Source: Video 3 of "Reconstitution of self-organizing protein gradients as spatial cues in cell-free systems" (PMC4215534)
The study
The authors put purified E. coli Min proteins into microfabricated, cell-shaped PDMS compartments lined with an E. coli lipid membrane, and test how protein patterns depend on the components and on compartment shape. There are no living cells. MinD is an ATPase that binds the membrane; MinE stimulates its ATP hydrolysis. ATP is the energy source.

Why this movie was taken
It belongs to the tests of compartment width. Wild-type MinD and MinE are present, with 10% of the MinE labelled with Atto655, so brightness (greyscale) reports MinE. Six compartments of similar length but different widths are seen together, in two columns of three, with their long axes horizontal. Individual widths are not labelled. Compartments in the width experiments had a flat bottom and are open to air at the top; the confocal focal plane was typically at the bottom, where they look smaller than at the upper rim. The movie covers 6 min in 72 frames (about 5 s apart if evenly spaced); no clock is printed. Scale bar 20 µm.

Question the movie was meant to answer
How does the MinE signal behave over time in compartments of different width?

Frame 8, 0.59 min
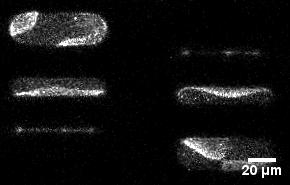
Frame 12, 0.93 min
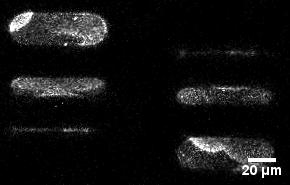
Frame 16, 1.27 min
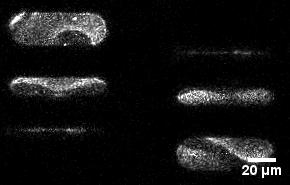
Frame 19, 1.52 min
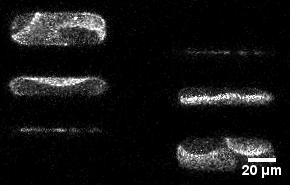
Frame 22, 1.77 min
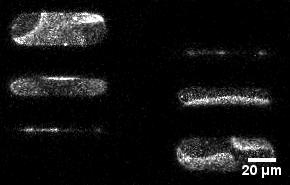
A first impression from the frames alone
The diagonal layout ends up mirrored across the long axis after two and a half cycles. Seen: at 0.51-0.68 min MinE is confined to the upper-left corner and the lower-right side. At 5.83-6.00 min it is confined to the lower-left corner and the upper-right side. In between, the left front changes from diagonal (1.52-2.20 min) to nearly straight across the compartment (4.31-5.07 min). Inference: the compartment may be moving between two mirror-related diagonal modes, or relaxing toward a more symmetric lengthwise mode. The notes record each front but not this reversal. The two times may be different phases for the right half, so part of the mirroring could follow from the drift between halves.

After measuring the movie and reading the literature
Patch swaps corners at one end only
In the one widest cell-shaped well, the bright protein patch at the left end sits in the top corner early on and in the bottom corner two cycles later, because that end's up-and-down swing fitted in an extra half-beat; the right end did not flip.

First, the limits. This is one event, at one of two ends of one well, in six minutes. The test that would separate a single slip from steady beating cannot be run on two cycles. The repeat test in the 50 µm wells of Video 4 came out largely against generality: 1 of 18 ends passes, under a criterion set afterwards.

In the widest well MinE alternates lengthwise between both poles and the centre, and also between the upper and lower walls. The first reader saw the patches on one diagonal early and on the other at the end, and proposed mirror-related diagonal modes or relaxation to a lengthwise mode.

The left end does change corner at the same lengthwise phase: upper/lower grey levels are 157/56 at frame 9, 130/78 at frame 39 and 59/143 at frame 69. Pairs of left-end images 59 frames apart match better mirrored in 12-13 of 13 cases, whatever the region width. That gap is two lengthwise cycles, not two and a half.

The right end does not flip. Its upper corner is bright near frames 21, 47 and 72, so the final upper-right patch occurs every cycle. Exactly two cycles apart it matches neither way well, so it has drifted but not reversed. The centre repeats unmirrored. The reader's own caveat, that the halves were compared at different phases, was right. The signed diagonal amplitude alternates within each cycle, the outcome the reader said would refute a slow switch of modes.

What changed is the count of swings. Between frames 4 and 65 the left up-down signal crosses zero through five half-cycles while the lengthwise signal makes four. Its best period is 24.5 frames against 30.5 lengthwise, close to the 24-26 frames of the two middle-width wells. An odd extra half-cycle puts the patch in the other corner. One of those swings is weak, and a Hilbert phase count I first used proved method-dependent (2.56 against 1.34 cycles), so I rely on crossings and fits only. Why the rhythms differ is inferred or unknown.

Five of five testable ends in the other wells of this movie keep their orientation, and brightness and frame differences are steady, so drift or focus is not the cause.

The paper shows single frames of short-axis and more complex patterns and slowing by evaporation, but no time course for wide wells. Mixed Min modes, axis switching and irregular phases are known, nearest in PMC4923923. What is left is a small timing detail: an ordinary case of a known kind.

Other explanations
1) Whole pattern switches between two mirror-related diagonal modes (first reader). Against: right end and centre do not reverse, and the signed diagonal amplitude alternates within each cycle (+0.06, -0.07, +0.04, -0.08, +0.05, -0.05), which the reader named as refuting. About 0.05.
2) Relaxation to a symmetric lengthwise mode. For: left asymmetry is small at f51-55; lengthwise contrast rises 94, 100, 109. Against: left asymmetry returns at f69-72; right stays strongly transverse. About 0.08.
3) Irregular wide-well dynamics, with the half-cycle bookkeeping a coincidence. For: one event only; crossing intervals are uneven (9.3 to 15.7 frames); 1 of 18 ends in Video 4. About 0.12.
4) Drift, focus, bleaching, splice: excluded; neighbouring wells stay regular.
One slip versus steady beating are variants of the best explanation and cannot be separated here.

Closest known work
Nearest: PMC4923923 (passages opened). Shaped E. coli cells; longitudinal, diagonal, transverse and striped modes, multistability, stochastic axis switching at low aspect ratio, coupling of longitudinal and transverse modes. Same: mixed modes that change. Differs: living cells and whole-cell axes; no one-ended corner swap in the passages read.
PMC4601790 (passages): irregular MinD maxima in flattened cells, in experiment and stochastic model. Same kind of irregularity.
PMC5217063 (passages): confined chambers with oscillations, rotations and waves; no corner swap in the passages read.
PMC8175580 (passages): wide chambers with incoherent fronts, phase waves and phase defects; no cell-shaped walls.
PMC4215534: source paper.
Left as new: only the timing detail at one end of one reconstituted well.

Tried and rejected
Hilbert phase gain at the left end (2.56 cycles in a check, 1.34): method-dependent, withdrawn.
Claim that Video 4 repeats the effect: the 0.71 mirrored against 0.05 direct match allowed 2 frames of jitter; without it the same end gives 0.15 against -0.21 at three periods and 0.29 against -0.40 at four, and only 1 of 18 ends passes. Withdrawn as a general statement.
Whole-well mirror match f9 to f69, r 0.70: the ends and centre behave differently, so it does not show a whole-pattern reversal.
First Video 4 run: box coordinates mis-ordered, discarded. First lower-right-well mask included the scale bar; those right-end values are ignored.
In a check the right end gave direct 0.19, mirrored -0.13 at two periods, but a check shows this depends on lag and region width.

